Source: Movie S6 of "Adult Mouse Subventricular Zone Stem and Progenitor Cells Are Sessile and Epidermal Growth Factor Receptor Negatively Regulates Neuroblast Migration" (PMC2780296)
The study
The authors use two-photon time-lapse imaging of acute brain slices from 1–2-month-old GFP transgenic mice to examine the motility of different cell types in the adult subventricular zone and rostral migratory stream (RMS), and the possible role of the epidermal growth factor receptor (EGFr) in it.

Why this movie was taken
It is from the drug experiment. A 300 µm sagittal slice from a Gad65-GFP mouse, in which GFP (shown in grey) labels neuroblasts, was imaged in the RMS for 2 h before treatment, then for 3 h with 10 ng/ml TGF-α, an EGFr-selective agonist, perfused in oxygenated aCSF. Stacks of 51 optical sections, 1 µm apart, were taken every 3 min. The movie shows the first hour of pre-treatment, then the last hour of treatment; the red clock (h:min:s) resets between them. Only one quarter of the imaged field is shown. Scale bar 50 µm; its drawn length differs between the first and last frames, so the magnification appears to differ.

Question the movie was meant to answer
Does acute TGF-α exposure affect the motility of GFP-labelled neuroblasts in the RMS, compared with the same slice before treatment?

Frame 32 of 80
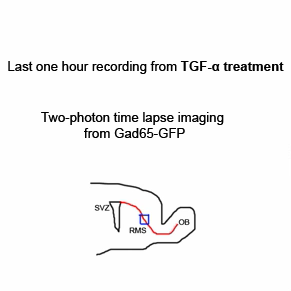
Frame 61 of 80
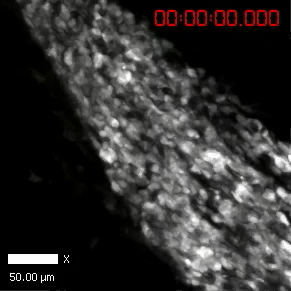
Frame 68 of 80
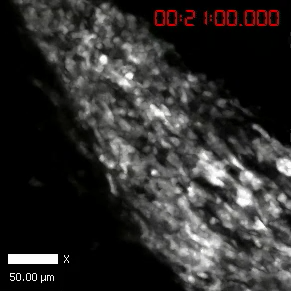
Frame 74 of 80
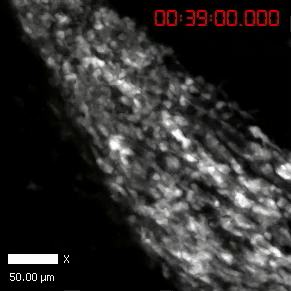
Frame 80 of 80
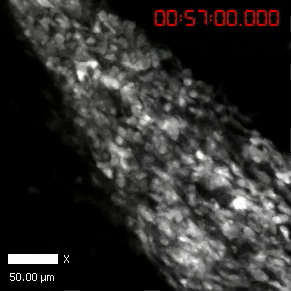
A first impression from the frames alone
A few neuroblasts still make fast move-and-pause runs among stationary neighbours. Seen: a spindle-shaped soma probably advances bulbward to about 48 min and then becomes compact. Another bright soma sits still at 42-45 min, then moves about 23 µm by 57 min, parting from the cells behind it. Neighbours barely shift. Inference: the population looks split into movers and non-movers rather than uniformly slowed, so TGF-α (or ageing) may act on the decision to start moving while sparing nuclear translocation. Receptor level could differ between cells. This rests on two cells, and the scale bar may overstate distances.

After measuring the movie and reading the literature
A few brain cells still run among stoppers
In a mouse brain slice treated with TGF-alpha, most young neurons barely move while one or two visibly still make short runs, which fits what the original paper already reports: fewer cells moving, at unchanged speed.

What came out against the finding comes first. My tracker found 14 of 316 treated tracks with long runs, but on inspection only about 4 of 14 look like real movement or shape change. A statistical split of the population therefore cannot be claimed from tracks. The test that rejected uniform slowing was also biased, because 369 of 519 spots were lost before treatment.

What is seen is simpler. Neuroblasts of the rostral migratory stream move in bursts with waits between. In the last hour of TGF-alpha, one bright soma leaves its cluster and advances about 16-24 pixels. The second cell elongates and then becomes compact, but its start is not secure. So 1 of 2 runs is confirmed. Around them the tissue is quiet: its pattern keeps a correlation of 0.41 over 54 min, against 0.08 before treatment, and magnification does not explain this.

The distance of 23 µm is probably too long. Texture size is similar in pixels in both halves, and Fig. 6F agrees with the earlier scale bar only. About 11-16 µm is likelier, by inference.

Is the stream uniformly slowed, or are many cells parked? A test without tracking asks whether one time stretch turns the first hour into the treated hour. It does not: the factor rises from 3.4 to 5.5 and then goes off scale, with the same trend in 4 of 4 quadrants. That favours parked cells, although static background or a focus change could imitate it. In untreated S2, ageing gives a nearly constant stretch of about 2. S2 also loses long runs over three hours, 20 of 135 to 3 of 244, so ageing may contribute. No control movie exists to separate it from the drug.

The source paper already gives the biology. Motile cells fell from 50.9% to 29.8%, whereas aCSF slices kept 98.5% of motility; the speed of moving cells was unchanged in 39 treated against 40 control cells; of 11 EGFr-low cells after treatment, 81.8% were stopped, and the authors describe the remaining movers as mostly EGFr-negative (Fig. 6). Fig. 5G shows steps and pauses in two cells. Fig. 4 and Fig. S3, also opened, concern receptor and lineage, not movement. Other agents act similarly through time spent stationary (PMC7556871; PMC4324876).

Thus the observation is partly confirmed, and its reading is the published one. Cause, receptor status of these two cells, and intact nuclear translocation are untested here. Nothing new is established; whether pauses lengthen in all cells remains open. Distances read from the treated half with its own bar should be treated with caution.

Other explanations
1. Slice ageing rather than drug as a contributor here, about 0.3. For: untreated S2 falls from 20/135 to 3/244 long tracks and its correlation decay stretches about 2-fold. Against: S2's stretch is nearly constant (2.05 to 1.85), unlike the treated slice; aCSF slices kept 98.5% +/- 12.9 of motility; S2 is another mouse line.
2. Uniform slowing of every cell, about 0.2 (raised, since the tracking test is biased). Against: the stretch factor is not constant; unchanged speed in 39 vs 40 cells.
3. Fixed EGFr-negative movers and EGFr-low stoppers as the full account, about 0.25. For: 81.8% of 11 EGFr-low cells non-motile after drug, and 3 of 3 followed throughout slowed then stopped. Against: EGFr-low were about 12% of nestin-GFP cells, few for a 21-point fall, though that is another line; the authors allow indirect effects.
4. Switching between moving and pausing in one population, about 0.5, compatible with the best explanation. For: saltatory steps in Fig. 5G (2 cells). Not separable from 3 here.
5. Projection or tracking artefact: about 0.15 for cell 2, 0.4 for cell 1.

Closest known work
Nearest: PMC2780296 (source, opened): same slice, same conclusion; only a pause and step distribution under the drug is not given.
PMC7556871 (opened, passages): bafilomycin cuts the share of migratory phases from 53.2 to 33.8% with speed not changed (114.9 vs 97.6 µm/h; 55 and 41 cells). Same kind of control, different agent.
PMC4324876 (opened, passages): blocking BDNF, endocannabinoid or FGF signalling lengthens immobility; TrkB-Fc lowers speed slightly, 61.2 to 51.6 µm/h. Different receptors.
PMC3460866 (opened, passages): nothing on pausing in the passages returned.
The authors' earlier study (ref. 7) is cited for a motile subset but was not found and not read.
Left as new: nothing established.

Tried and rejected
The two-component fit and scaled-displacement test as proof of a split: rejected after looking at all 14 long tracks (about 4 believable) and because 369 of 519 pre-treatment spots were lost. Template tracking of the two cells: forward and backward disagree. Off-stream landmark for drift: too dim. Magnification as cause of the quiet: rejected. S1 as control: drift and a dim interval. The Methods criterion of two cell diameters: 15-min windows too short. Pre-treatment displacement is better fitted by a lognormal (825) than by a mixture (831), so no split is shown there.

